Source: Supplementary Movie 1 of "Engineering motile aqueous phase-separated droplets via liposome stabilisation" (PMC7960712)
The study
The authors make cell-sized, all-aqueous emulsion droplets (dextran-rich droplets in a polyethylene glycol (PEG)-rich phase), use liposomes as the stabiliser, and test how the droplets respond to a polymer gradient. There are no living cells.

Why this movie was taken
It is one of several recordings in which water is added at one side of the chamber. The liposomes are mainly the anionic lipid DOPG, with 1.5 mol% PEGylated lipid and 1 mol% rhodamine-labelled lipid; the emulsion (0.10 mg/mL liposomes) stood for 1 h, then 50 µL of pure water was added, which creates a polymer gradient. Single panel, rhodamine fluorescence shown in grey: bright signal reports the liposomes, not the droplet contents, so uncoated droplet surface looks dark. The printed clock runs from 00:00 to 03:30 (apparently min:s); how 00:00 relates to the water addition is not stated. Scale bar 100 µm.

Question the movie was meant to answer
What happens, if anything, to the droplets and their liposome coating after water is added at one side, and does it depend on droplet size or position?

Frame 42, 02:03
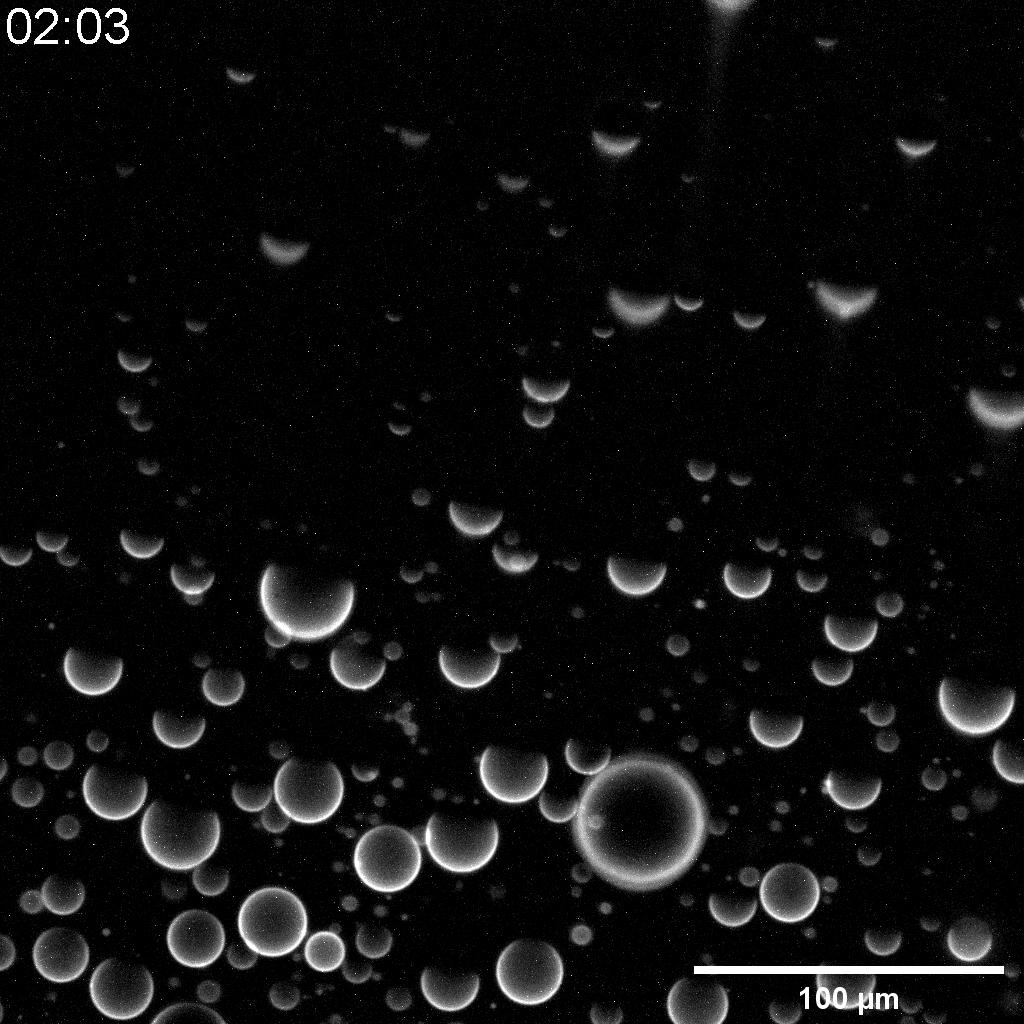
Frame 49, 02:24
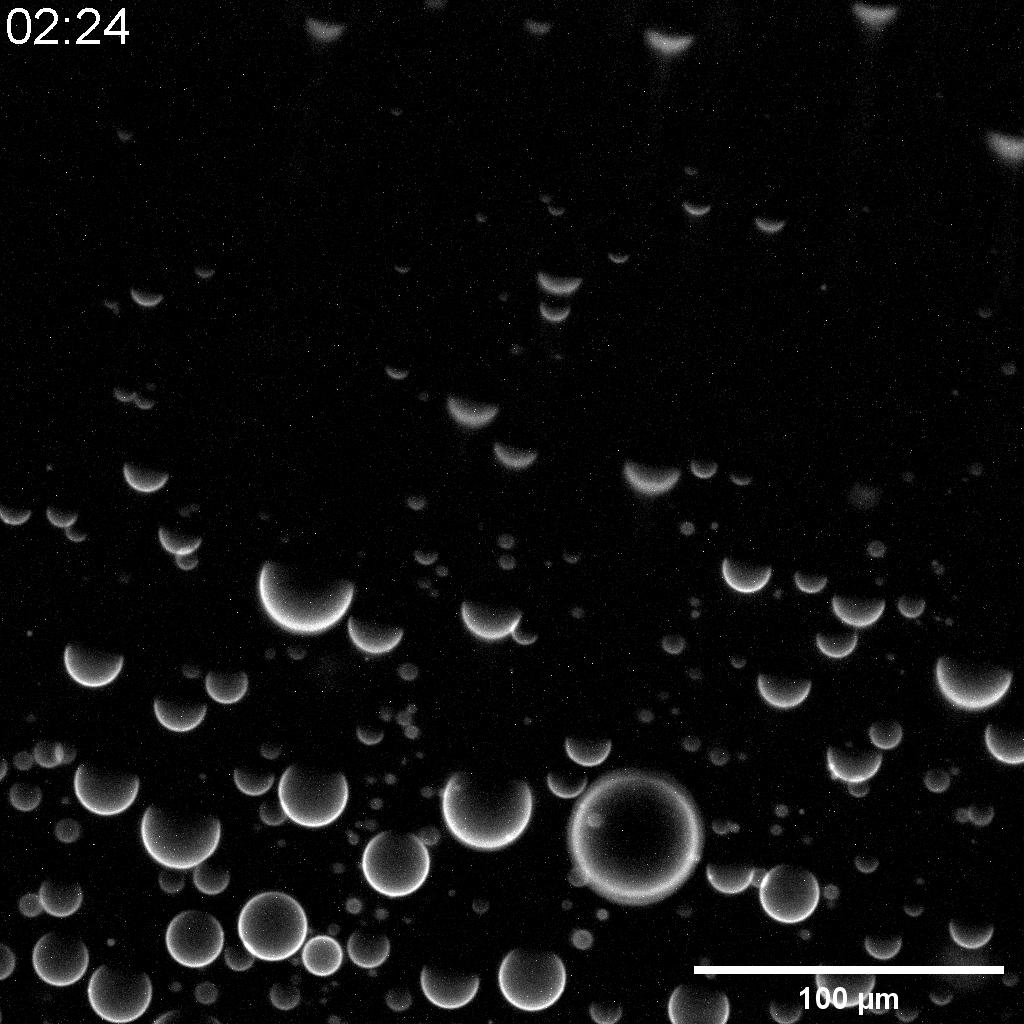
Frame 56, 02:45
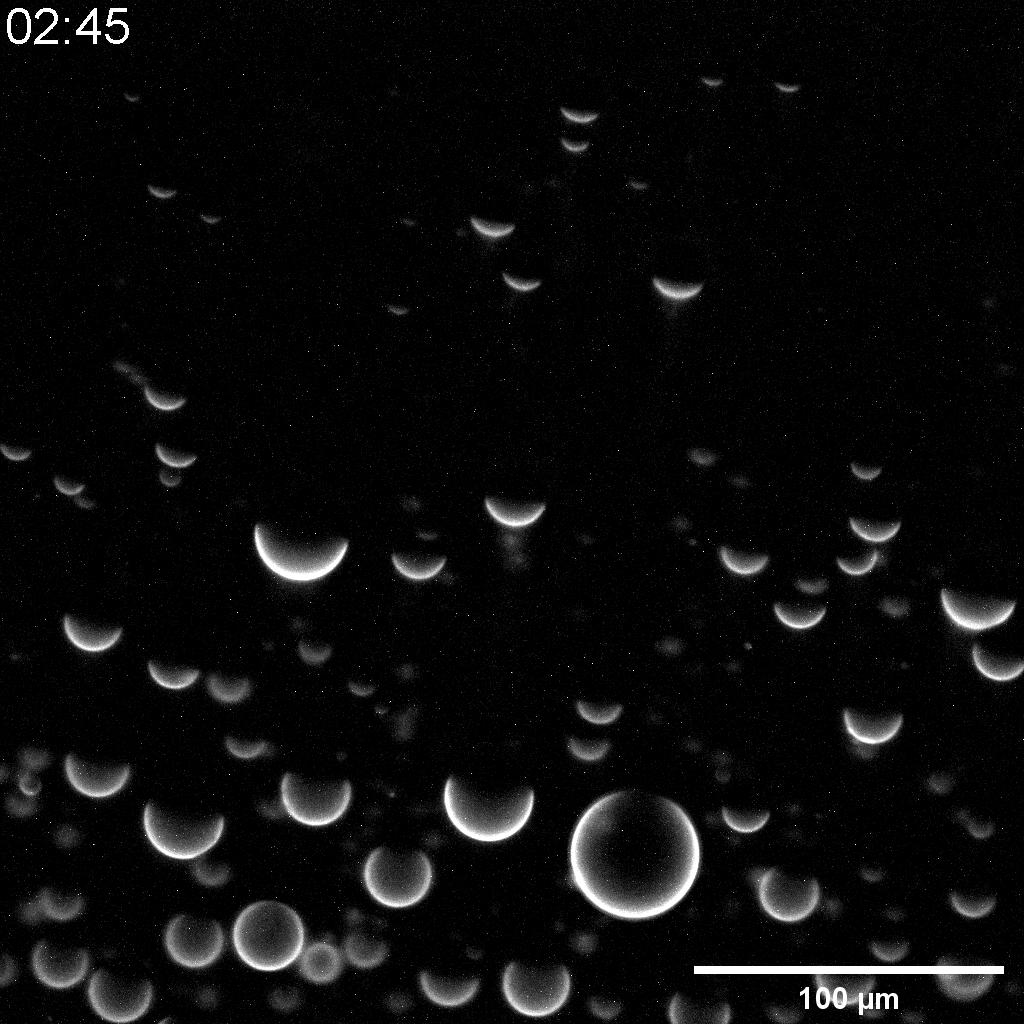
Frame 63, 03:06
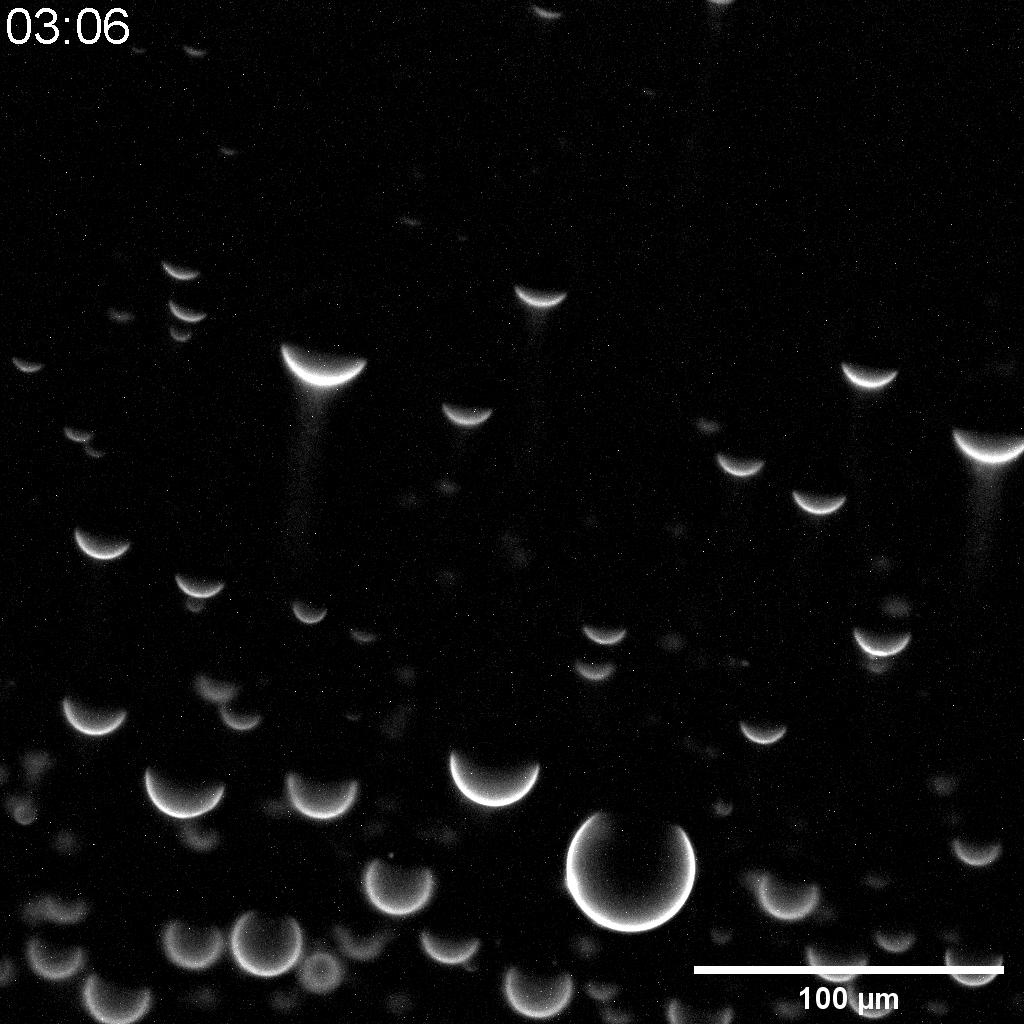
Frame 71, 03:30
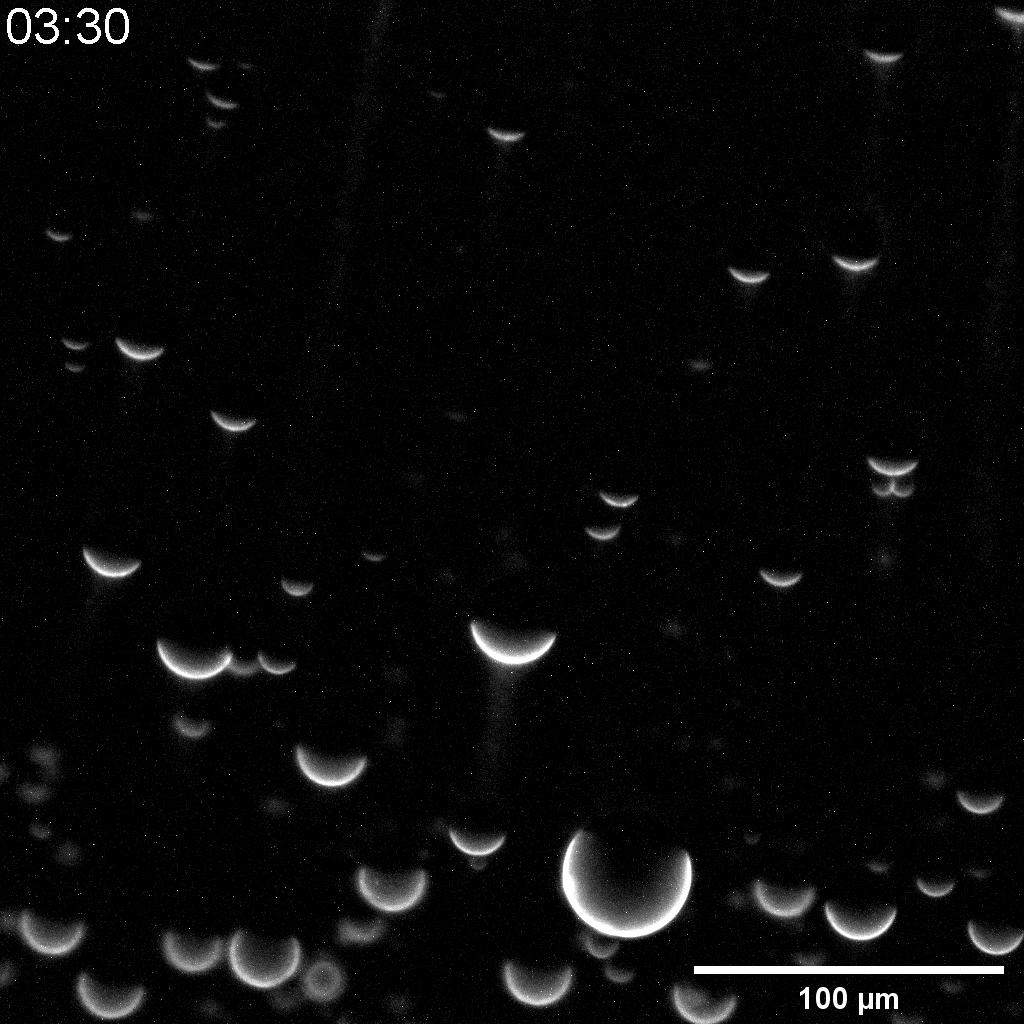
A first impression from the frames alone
The rear tail is a narrow, long-lived thread drawn from a pointed cap; it could be a dextran-rich filament rather than only shed liposomes. Seen: the cap draws to a point and a thin line tens of micrometres long extends from it. A streak still marks the path at frame 71, after the 30 µm droplet has left, without spreading obviously. Established: aqueous two-phase interfaces have very low tension, so stresses can deform them easily, and converging surface flow can draw threads from a droplet pole in other systems. Inference: liposomes may be ejected freely, or may coat a thread of droplet phase pulled out by tip-streaming. The rhodamine signal cannot separate these, and the second would mean that the droplet also loses contents.

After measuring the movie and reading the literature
Droplet tails are probably just shed liposomes
Fast droplets leave a thin fluorescent streak that stays narrow for tens of seconds; in the two streaks measured, shed 150 nm liposomes would stay about that narrow too, and neither showed the beading or snapping back expected of a thick liquid thread, but the droplet contents were never labelled.

No recording labels dextran, and my attempt to measure droplet diameter failed. Whether a moving droplet loses contents is therefore untested here; what follows bears on it indirectly.

When water is added, the liposome coat of each dextran droplet is swept to the rear and the droplet moves. The first reader saw a narrow tail and asked whether it might be a pulled filament of droplet phase. The tail is real: it follows all 4 droplets named, and smaller ones, and appears in 2 of 4 other movies opened. I measured two streaks, one in Movie 1 and one in Movie 3.

In Movie 1, averaged by age, the tail is one central peak with sigma 2.4 µm, about 2.9 µm at 18-22 s, while brightness falls severalfold. Two separate positions widened more and one not at all. It looks like a diffuse, patchy column rather than a thread with edges.

Narrowness was the main argument for a filament. The paper's liposomes are 150 nm across and it assumes 100 cSt for both phases, so they should diffuse at about 0.03 µm²/s. The two streaks give about 0.05 and 0.014. A simulation with black clipping recovered known values to within about 25%. Shed liposomes would thus also look like a long-lived line.

Movie 3 offers the better test, though only one event. A droplet sheds almost its entire cap and departs. Over the next 40 s the streak keeps its width, does not shorten, and forms no regular beads. Its half-maximum length did fall in the 8 s while the cap left, which I cannot separate from the cap's departure. A liquid thread of that radius should round up in under a second at 1 µN/m; survival would need about 0.01 µN/m. This is scaling, not a measured tension.

Volume argues against a thick filament: a dextran cylinder 2-2.5 µm in radius would shrink a 30 µm droplet's diameter by 4.5-7%, whereas the paper plots 5 droplets within about 3% (Fig. 3g). A thread 1 µm or thinner would escape this.

The paper reports the tail and explains it as liposomes expelled from a crowded rear pole, supported by coat fluorescence that falls once motion begins. Droplet-phase filaments do occur in a different PEG/dextran system.

Both streaks fade more than their widening explains; bleaching, focus or stretching were not separated. The observation stands, the filament reading is not supported, and the ordinary explanation is already in print.

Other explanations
1. Dextran-rich thread as wide as the streak (about 4%). For: pointed cap, narrow patchy streak. Against: eta*R/gamma for R=2.5 µm and 0.1 Pa s is 0.025 s at 10 µN/m and 2.5 s at 0.1 µN/m; surviving 20-40 s needs about 0.01 µN/m, far below what the paper's formula gives for its stated composition. Scaling only: interfacial tension in the diluted region was not measured.
2. Sub-resolution thread, or dextran mixing into the wake with the liposomes (about 6%). Radius 1 µm costs about 3% of volume and 1% of diameter, which Fig. 3g cannot see. Fluid with vanishing interfacial tension would neither bead nor retract. Not excluded.
3. Cohesive strand of packed liposomes (about 2%). For: little widening, patchy. Against: no curling or snapping seen.
4. Blur or display artefact (below 1%): tails persist after the droplet leaves and recur in Movies 2 and 3.
The pointed cap is weak evidence for tip-streaming: liposomes converging on the pole also look like a point when the display is saturated.

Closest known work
PMC7960712 (source, opened in long passages) is the nearest: same tails, explained as liposome desorption. Left as new: only the width, fading and detached-streak measurements, which support its explanation.
PMC9684484 (opened at passages on filaments): a filament rises from a dextran-rich droplet into a PEG-rich solution by Marangoni transport. Same: droplet-phase filament in PEG/dextran. Differs: CaCl2 plus SDBS, millimetre scale, fixed droplet, contents dyed.
PMC10520641 (abstract only): all-aqueous swimmer with long-lived chemical trails from slow polyelectrolyte diffusion; no liposome coat.
PMC13307370 (abstract only): directional motion of all-aqueous droplets; the opening seen does not mention tails.

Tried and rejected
Droplet diameter from the dark disc in Movie 2: fits scattered from 18 to 43 µm and were discarded, so constant volume rests on Fig. 3g. Per-band widths are unreliable once the streak is dim (sigma hits its bound), so age stacks were used, which may hide local widening. First Movie 3 run failed on scale-bar detection, redone. No axial spectrum was computed, so irregular beading is not excluded. Movie 2 tails were viewed, not measured. Movies 4 and 5 not opened. Searches on thread break-up and desorption gave nothing closer.

